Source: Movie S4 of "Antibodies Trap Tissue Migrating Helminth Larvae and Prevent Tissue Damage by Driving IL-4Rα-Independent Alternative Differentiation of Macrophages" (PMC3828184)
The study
The authors study how antibodies act against larvae of the mouse intestinal worm Heligmosomoides polygyrus bakeri, using infected mice and co-cultures of larvae with mouse bone marrow-derived macrophages.

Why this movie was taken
It tests the role of the macrophage enzyme Arginase-1. Infective L3 larvae were cultured for 24 h with macrophages from Arg1f/f Tie2-Cre mice (Arg1 partially deleted) or Tie2-Cre mice (control), with immune serum from challenge-infected C57BL/6 mice. Suspensions were put on glass slides under cover slips and filmed at once. Bright field, 10x objective, no fluorescent markers; the sepia tint reports nothing. The larva is the long worm; the small round cells are from the macrophage culture. Clips appear to be shown one after another: the last frame is labelled Tie2-Cre, the first has no label, so its genotype is unsure from that frame alone. The methods give 20 frames at 3 s intervals (60 s) per series; the edited movie's playback timing is not stated. No clock or scale bar is visible in the two frames checked.

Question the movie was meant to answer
Does macrophage Arginase-1 make a difference to how the larvae move and to the contact between macrophages and larvae?

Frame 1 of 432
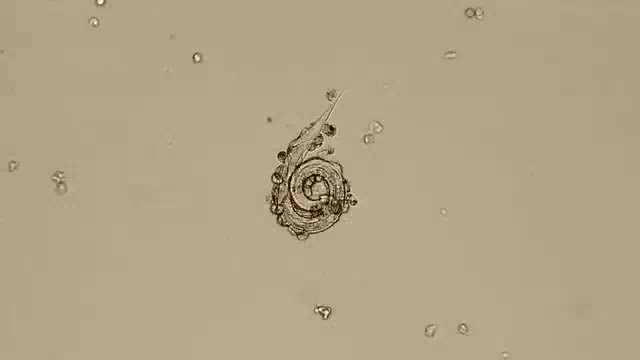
The system is an infective H. polygyrus larva under attack by macrophages that recognise it through antibody. The larva moves by contracting longitudinal body-wall muscles on opposite sides, bending a pressurised body enclosed in a tough cuticle. It is far too large for one macrophage to engulf, so the cells must act on it from outside. In other work, immune-serum antibodies coat the larval surface, and Fc receptors, helped by complement, let macrophages hold on. Arginase-1 inside macrophages converts arginine to ornithine and urea, feeding polyamine and proline synthesis. Comparing partial Arg1 deletion with the Tie2-Cre control asks whether this metabolism is needed for attachment, for slowing the larva, or for both.

After 24 h together, macrophages have already engaged this larva: round cells line the outer turn of its coil and the tapered end, which is probably the tail, while others remain scattered singly or in small clumps. Cells crowding the worm at much higher density than the surrounding fluid suggest adhesion, though only movement can show that they are truly bound. The larva is tightly coiled, but a live, bending worm can coil too, so this frame cannot tell whether it is immobilised. This clip's genotype is also unsure.

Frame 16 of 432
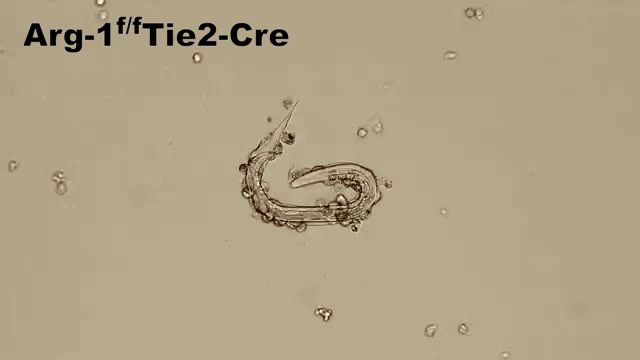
The label now identifies this clip as Arg1f/f Tie2-Cre, and the larva here is clearly not paralysed. After only small shifts in its coil, it springs open into a broad hook, then bends more tightly again. The opening falls between two successive recorded images, about 3 s apart if none was left out. Such coiling and uncoiling needs working nerves and body-wall muscle pulling against a pressurised body, although elastic recoil could do part of the opening.

The macrophages pass the adhesion test: cells along the flank and near the tapered end travel with the worm through the swing, while most free cells stay where they were. They are therefore bound firmly enough to resist drag, so partial Arg1 deletion has not abolished attachment. Whether it restores movement needs the control.

Beyond the darker body, the tapered end looks clear and loose, so it is probably retained L2 cuticle (the sheath) rather than the tail itself. Some cells may therefore grip the sheath, which could weaken their hold on the larva inside.

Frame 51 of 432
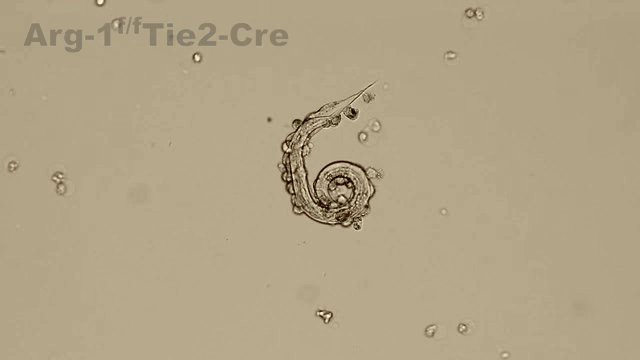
The larva is still driving strong body bends: the end opposite the sheath, probably the head, swings out until the worm is a wide U, then winds into a tight spiral within one recorded interval. It holds that spiral through the following images while the rear half slowly curls round toward the coil, and in the last image the sheathed tip swings part of the way back. The rapid recoiling suggests a strong contraction of body-wall muscle along one side, and the sustained coil probably reflects continued tone there. Every bend seen here curves toward the same side. The larva is mobile but makes little net progress, as expected without a travelling wave of bends.

The macrophages stay on through this larger excursion, including those wound inside the spiral. Cells beside the clear tip follow it as it swings, supporting attachment to the sheath. Grip therefore coexists with movement here, but whether Arginase-1 loss explains that still needs the control.

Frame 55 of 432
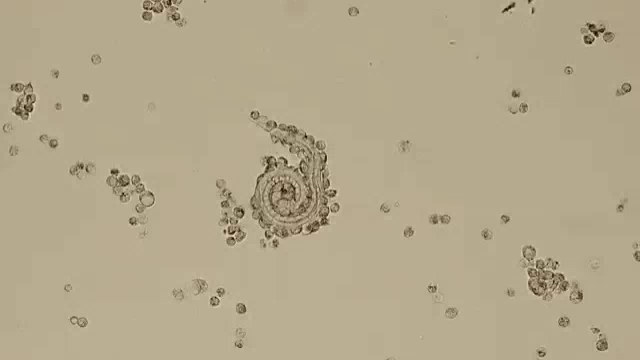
The recording leaves the first larva in its spiral, with no new image of it after the last small tail swing, so nothing here suggests that it became paralysed. The scene then cuts to a different larva in a new field, so its tighter coil and extra cells are a separate case, not a response by the first worm. No label shows yet, so its genotype is unsure.

Macrophages have covered this second larva more completely, forming an almost continuous row along the outer turn and extended flank and reaching the clear tip, probably sheath again. Many more free and clumped cells surround it, so heavier coverage could reflect more cells available to collide and bind rather than stronger adhesion or intact Arginase-1. A string of cells beside the coil may be loosely associated or shed. The larva is wound into several turns, which could be sustained muscle contraction or a resting posture; only the following frames can show whether it still moves.

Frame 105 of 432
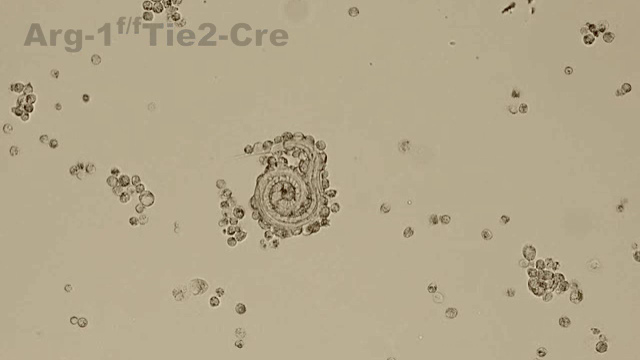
This second larva, now labelled Arg1f/f Tie2-Cre, is alive but moves much less than the first. Its sheathed end sweeps over toward the coil by about four cell widths in two successive images, then eases back by a little under one cell width over the rest of the clip, while the tight spiral barely changes throughout. A pale pair of particles keeps drifting through the fluid, so the recording is still running and the coil really is quiet. Contraction of body-wall muscle near that end probably drove the bend, again toward the coiled side, and its slow, partial reversal looks like fading tone or elastic recoil.

The macrophages lining that end ride inward and back with it, so they are bound here too, while the string of cells beside the coil does not shift and probably is not attached to the moving part. The clear tip projects past the darker body as a fine extension, supporting retained sheath.

Two larvae with the same macrophage genotype thus differ in activity. Heavier cell coverage could be restraining this one, but a resting coil or natural variation would look the same, so one quiet worm says little about Arginase-1.

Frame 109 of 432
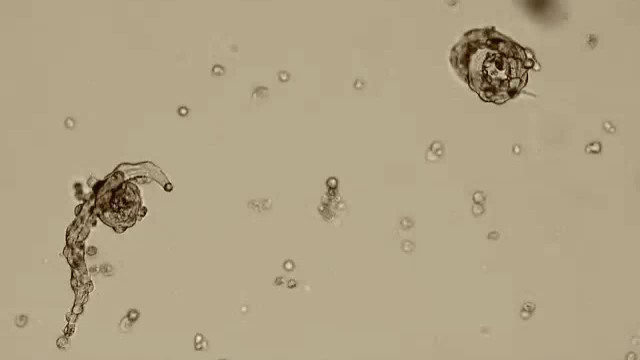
No further movement of the second larva is recorded before its clip ends. The recording then cuts to a new field with two other larvae, so their appearance is not a response by that worm. No label shows yet, so their genotype is unsure.

Macrophages are bound closely to both worms: many merge into a scalloped outline rather than standing off as separate beads. Some may have spread on the antibody-coated surface, as macrophages do elsewhere when a target is too big to engulf, but the coils lie out of focus, which thickens dark edges and makes cell shape unreliable here. Fewer free cells surround these larvae than the last one, so heavy coverage does not require a crowded field; the worms may have gathered the cells.

One larva is coiled in its middle, with a long, cell-clad, tapering end and, beyond the coil, a wide, clear, blunt end carrying a cell or particle at its tip. The clear part is probably the transparent head end, perhaps inside loose sheath, since the other end narrows as a tail does. The other worm is tightly wound. Whether either can still bend is not yet shown.

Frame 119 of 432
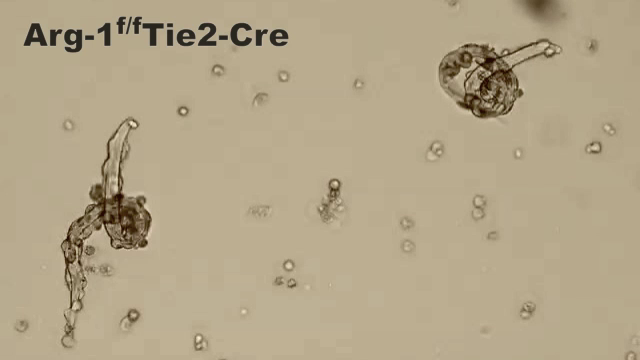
Both larvae are alive and bending, and the label now places them with Arg1f/f Tie2-Cre macrophages. In the larger worm the clear end lifts off the coil and swings upright in two quick steps, one in each new recorded image, while its long cell-clad end shifts only slightly. The second worm pushes out a similar clear end and its coil loosens. Body-wall muscle is therefore still working despite dense macrophage cover.

The clear end straightens as it swings, and both worms extend one, which fits a living, transparent end, probably the head, rather than empty sheath. Loose sheath around that moving body remains possible.

The macrophages around the coils, and the particle or cell at each clear tip, travel with the worms while free cells stay put, so binding survives. Movement is uneven along the larger body, which could mean cells stiffen the clad end, or simply that its muscles are not active.

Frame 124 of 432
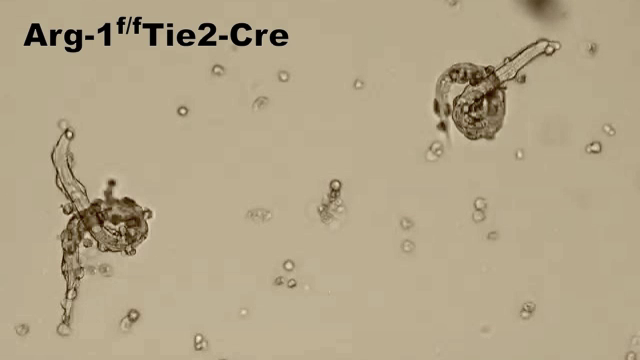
Both larvae are still contracting body-wall muscle under their coat of macrophages, each changing posture abruptly within one recorded interval. The larger worm swings its clear end away from the coil, over the base of the cell-clad end, and the coil opens into a looser ring. The second worm shifts and rearranges its coil and frees its cell-bearing, finely tapered end, while its clear tip stays almost in place. Free cells do not move, so fluid flow is not the cause.

That fine taper looks like a tail or its sheath, and the clear end lies at the other end of the body, which strengthens the view that it is a transparent head region.

Most bound macrophages follow these bends, including cells on the freed taper and at the larger worm's clear tip. A few protrude from the larger coil, perhaps held by only part of their surface. In this clip, dense attachment has not stopped movement; Arginase-1's contribution still needs the control.

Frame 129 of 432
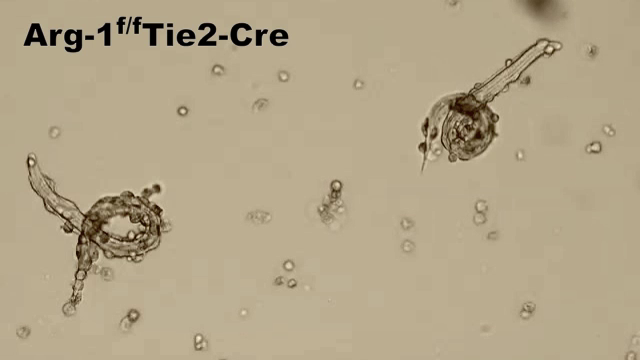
Both larvae keep bending beneath their macrophages. In the larger worm the coil relaxes into a wide ring, the clear end swings further outward, and the thin cell-clad end is drawn in toward the coil. Muscle tone along the inner side of the curve has probably dropped, letting internal pressure and the elastic cuticle open the coil. The second worm shifts and tightens its coil and exposes more of its fine tail, while its straight clear end barely moves.

The opened ring shows macrophages on its inner as well as outer face, so cells between the turns have not locked the coil shut. A short chain protruding from the ring travels with it, so its outer cell is probably held through its neighbour. By contrast, the pale round cell near where the larger worm's clear tip had been keeps almost the same place it had before the tip swept past, so it was free all along rather than torn off. Attachment therefore survives without stopping movement.

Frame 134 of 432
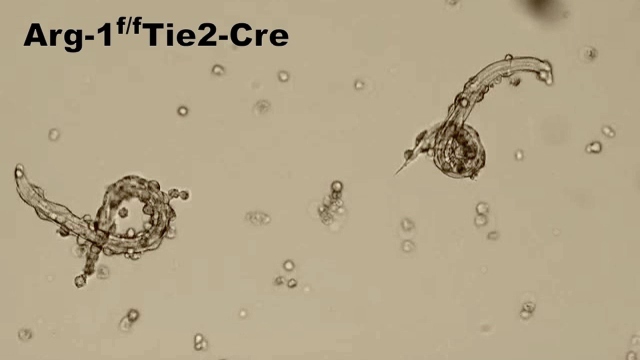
Both larvae are still bending under their macrophages, and the second worm now actively bends its clear end. That end was straight; now it arches over and its tip dips, while the coil tightens its footprint, shifts away and pays out more cell-clad body. Shortening of muscle along the inner side of the arch probably drives this. The smooth bend and lengthwise internal lines favour living body over empty sheath, though a body bending inside a sheath would look similar. The fine tail swings outward as well.

In the larger worm, the ring widens and the clear end reaches further out, while the thin end draws in further.

The macrophages at the second worm's clear tip and near its tail travel with it, and the larger worm's cell chain follows its ring. One cell sits within that ring without clear wall contact; it may be loose, or tethered out of focus. Binding and vigorous movement still coexist.

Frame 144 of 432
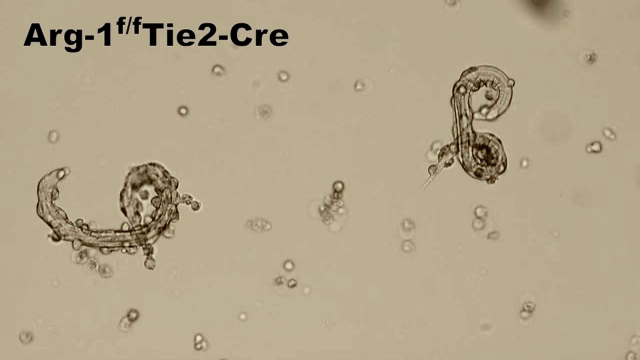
Both larvae keep contracting body-wall muscle, now mainly toward their clear ends. The second worm tightens its arch in two steps into an almost closed loop. The larger worm first narrows and shifts its ring, then hooks its clear tip inward, while the thin end draws in further. Both ends of each worm curl toward the same side, so muscle shortening there probably dominates, as in the first larva. Small folds or crowded cells line the inside of the second worm's loop; they may be cuticle or loose sheath buckling under compression.

The cell inside the larger worm's ring travels with it, and a cell beneath the second worm's arch also follows the bend, so both are probably tethered out of focus. Pale cells near that worm's tail, by contrast, keep the places they had from the start of the clip and were probably never bound.

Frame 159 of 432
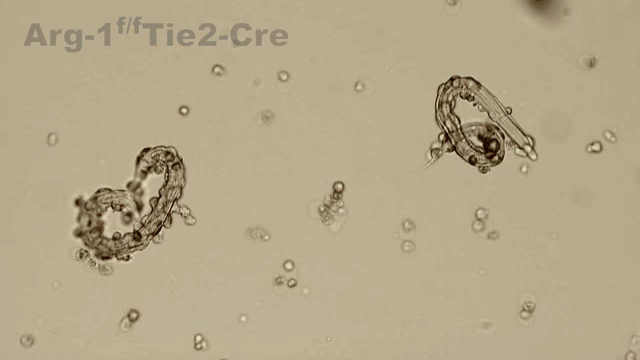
Both larvae are still contracting strongly, each taking up two new postures in the two new images recorded here, with no sign that the bending is slowing. The larger worm first hooks its clear end further inward, then curls it into a nearly closed ring while its opposite coil opens into a hook. Muscle probably shortens along the inner side of one end as it relaxes at the other, so the two ends are controlled partly independently. Parts of the body blur as they bend, which suggests the worm also moves in depth. The second worm drops its arch onto its coil, then straightens its clear end and thrusts it past the coil, a clear reversal of the earlier curl. The stretch between the two postures is one image shown twice as long, so it is not a pause by the worms.

Small beads remain along that straightened inner edge, where compression folds should have flattened, so at least some are probably bound cells. The larger worm's cell chain still travels with it, while free cells beneath it stay put. Attachment and vigorous movement continue together in this Arg1f/f Tie2-Cre clip.

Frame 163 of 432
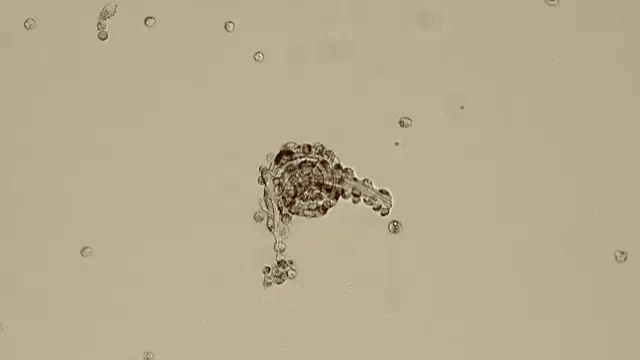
The pair's clip ends on the posture just described, with no new image of either worm, so it ends while both are still active. The recording then cuts to a different larva in a new field, unlabelled so far, so its genotype is unsure and its posture is not a response by the earlier worms.

Macrophages have loaded this larva very heavily: rounded cells form a nearly continuous layer round the tight coil, appear to lie over or between its turns, and line both sides of the blunt end projecting from it. Few free cells remain nearby, so the worm has probably gathered them, which again argues against crowding as the sole cause of dense cover. At the other end, a thin, clear, creased strand, probably the fine tail or collapsed sheath, leads to a clump of cells. Those outermost cells may hold on to one another rather than to the larva.

The coil could reflect sustained muscle contraction, restraint by the cells or rest; only the following frames can show whether it moves.

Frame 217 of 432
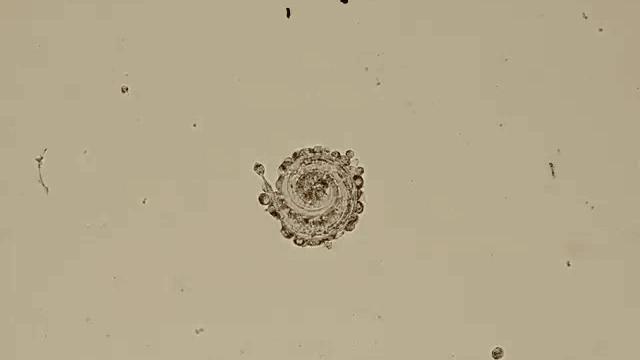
The heavily loaded larva, now labelled Arg1f/f Tie2-Cre, is alive or at least not rigid, but only its ends move clearly. Its blunt, cell-lined end swings away from the free cell beside it by about three cell widths, fast in the first images and then ever more slowly, almost stopping by the end. As it swings, the tail-side strand also shifts sideways by nearly one cell width and the inner turns rearrange, whereas the outer wall of the coil stays fixed. The free cell beside the blunt end does not shift, so flow is unlikely. A body-wall muscle contraction that fades probably drives this, though slow elastic recoil would give the same decelerating course. Macrophages ride along with both ends, so they are bound, and the clump on the strand is tugged a little as it moves. The dense coat may restrain the coil, but this quiet larva and the vigorous pair share a genotype, so coverage or worm condition could matter as much as Arginase-1.

The recording then cuts to another larva, still unlabelled. It is wound into a tight, regular spiral, with macrophages mostly around the outer turn and one at the tip of a fine projection, probably tail or sheath. The inner turns look clearer, perhaps because coiling shields them from cells. Whether it moves is not yet shown.

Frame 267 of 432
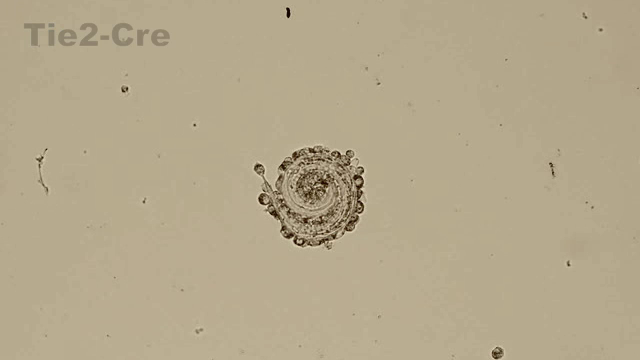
This larva is the first from the Tie2-Cre control, so its macrophages should have intact Arginase-1, and it makes no bend. Its spiral, fine projection and attached cells keep their positions through nine images; only in the last does the projection twitch, by about a tenth of a cell width. A tiny speck meanwhile drifts steadily past the worm, so the recording is not frozen. Ten images cover about half a minute if they are 3 s apart, so this is a short sample. The stillness fits a loss of neuromuscular drive or physical restraint. In other work Arginase-1 products such as ornithine and polyamines have been linked to impaired larval movement, but nothing here shows that pathway. A resting or dead worm would look much the same, and the coil need not mean contraction, since heligmosomes readily coil.

The macrophages form mostly a single row of rounded cells, lighter than the coat on the heavily loaded Arg1f/f Tie2-Cre larva, so cell load alone is unlikely to explain this stillness. With no real motion, their grip cannot be tested. The contrast favours an Arginase-1 effect, but quiet larvae also occurred in the Arg1f/f Tie2-Cre clips, so one control worm cannot settle it.

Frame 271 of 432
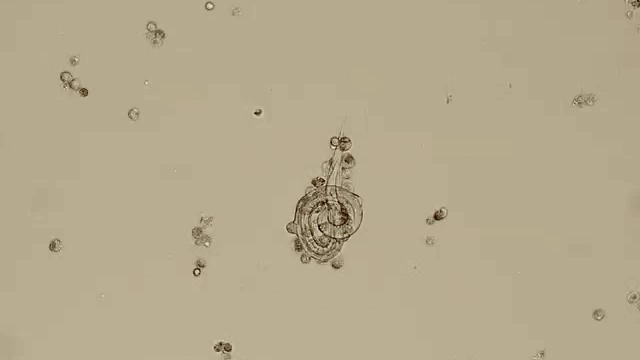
No new image of the first Tie2-Cre larva is recorded after its tiny last twitch, so paralysis, rest and death remain unseparated. The recording then cuts to a different larva, unlabelled so far, so its genotype is unsure.

Macrophages have bound this larva unevenly. They cluster along a pale, tapering end that finishes in a fine clear point, probably the tail with its sheath, and dot one side of the coil, while a broad loop on the other side is almost bare. Many cells float free nearby, singly or in clumps, so a good supply of cells has not produced a full coat; this again suggests that crowding alone does not set coverage. Patchy antibody on the surface, or cells rubbed off by earlier bending, could explain the gaps.

The turns cross over one another instead of lying in a flat spiral, but this posture alone does not show whether the larva can still move.

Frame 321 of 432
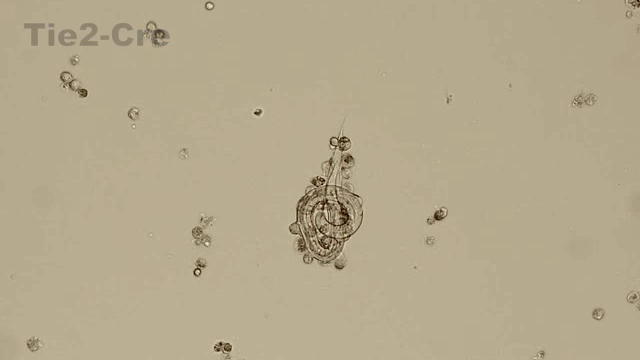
The label places this larva in the Tie2-Cre control, and it is clearly alive and moving, although its outline hides most of it. Inside the coil the inner end of the body, probably the head because the tail taper lies outside, pushes across the central gap, withdraws, pushes out a second time and withdraws again. The flank and its cells first ease outward by about a fifth of a cell width, then draw inward by nearly half of one. Two pushes, each reversed, need active body-wall muscle rather than elastic settling. A pair of unattached cells and small specks drift steadily one way, and settled cells nearby do not move, so flow is not the cause.

Macrophages along the flank travel out and in with it, so control cells are bound too, although such small shifts test their grip only lightly. The tapering end and its cells hardly move, and the worm never opens its coil. Its muscle is therefore not paralysed, yet its movement stays confined within the coil; since its cover is patchy, a heavy coat cannot account for that. Of the two control larvae so far, one is still and one is active, so intact Arginase-1 does not by itself abolish movement within 24 h.

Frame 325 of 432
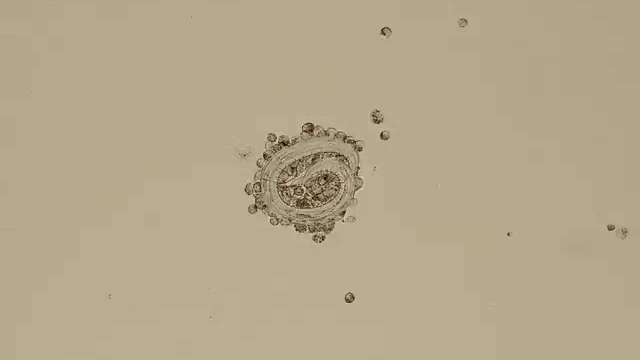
No new image of the second Tie2-Cre larva appears before its clip ends, so it is last seen still shifting inside its coil. The recording then cuts to a different larva in a new field, unlabelled so far, so its genotype is unsure.

Macrophages ring this larva in a nearly continuous row along the outer turn, mostly as rounded cells rather than flattened ones, with a small pile at one side where the outermost cells may hold on to their neighbours. Few free cells remain nearby, so the worm has probably gathered them. Granular, cell-like material also fills the centre of the coil; macrophages may have been enclosed there as the worm wound up, though overlapping gut could look similar.

The larva lies in a close, flat oval coil. Fine, regular marks along an inner edge probably are cuticle folds compressed by bending. Such folding can occur in a contracted, resting or dead worm, so only later frames can show whether it moves.

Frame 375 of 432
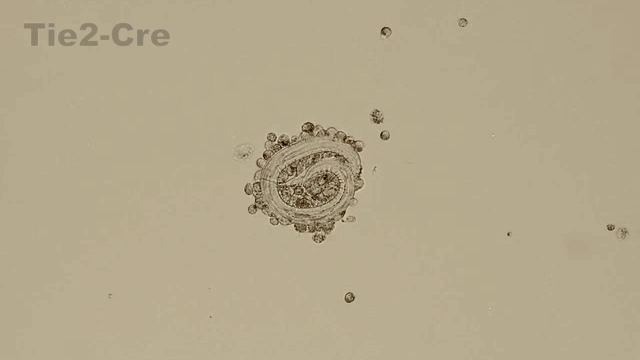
The third Tie2-Cre larva, now identified by its label, is almost motionless. In the first three or four images one short stretch of the outer turn eases outward by about a third of a cell width, and then it too stops; the other turns, the inner-edge folds and the neighbouring cells hold their places throughout. A brief, weak contraction could do this, but so could elastic settling, so it barely shows whether the worm is alive. Otherwise body-wall muscle produces no visible movement over ten images, whether through lost neuromuscular drive, restraint, rest or death.

The macrophages also keep their places, and the nearby free cells do not crawl, as expected for such slow-moving cells over so short a time. Without worm movement, their grip goes untested. Round outlines inside the coil favour enclosed macrophages over overlapping gut.

The contrast is now clearer but not clean: all five Arg1f/f Tie2-Cre larvae moved at least once and three swung large parts of the body, whereas two of three controls were nearly motionless and the third moved only within its coil. Since both groups bear bound cells, this fits Arginase-1 helping to limit movement rather than being needed for attachment, but a few selected larvae cannot prove it.

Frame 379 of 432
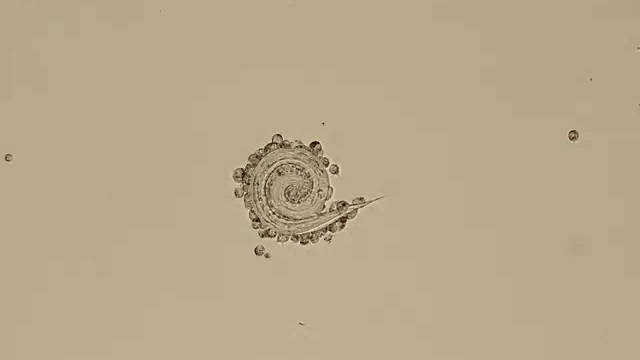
No new image of the third Tie2-Cre larva appears before its clip ends. The recording then cuts to a different larva, so its spiral is not a response by that worm. It carries no label yet, so its genotype is unsure.

Macrophages follow the surface this larva leaves exposed: mostly single, rounded cells line the outer turn and both sides of the projecting taper, while no clear layer lies between the inner turns. The worm may therefore have been coiled for much of the culture, shielding its inner surfaces; the previous larva, with cells apparently enclosed in its coil, shows this need not always happen. Dark granules in the inner turns are probably gut contents or cuticle folds.

The bare, needle-fine point fits a tail or its sheath, perhaps too thin to give cells much grip. Whether this larva can still bend is not yet shown.

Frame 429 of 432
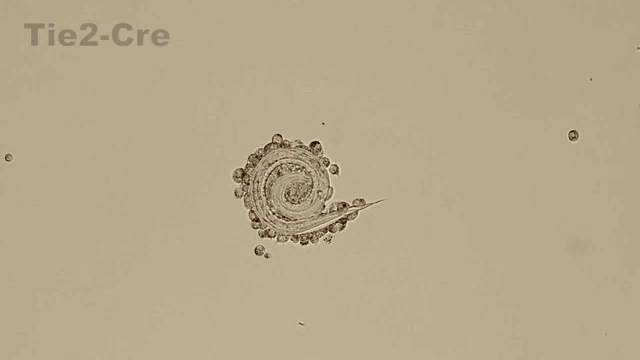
The label confirms this larva as a Tie2-Cre control, and only its tail moves. The bare tip and the cells on the taper dip by about a quarter of a cell width over the first images, then rise most of the way back and waver slightly to the end, while the outer coil cells and a nearby free cell stay exactly in place. Because the movement is local and reverses, faint body-wall muscle activity is more likely than settling or flow, so this worm is probably alive but nearly immobile. The macrophages on the taper follow the dip, but so small a bend hardly tests their grip.

Across the movie, all five Arg1f/f Tie2-Cre larvae moved, three of them vigorously. Of the four controls, one was active inside its coil and three were nearly motionless, and none opened its coil. Cells coat larvae in both groups, so Arginase-1, if it is the cause, probably acts after binding, perhaps through products that impair nerve or muscle. The most active control moved at least as much as the two quietest Arg1f/f Tie2-Cre larvae, so the groups overlap. Because deletion is partial and the larvae few and possibly selected, this shows an association; scored populations must test it.

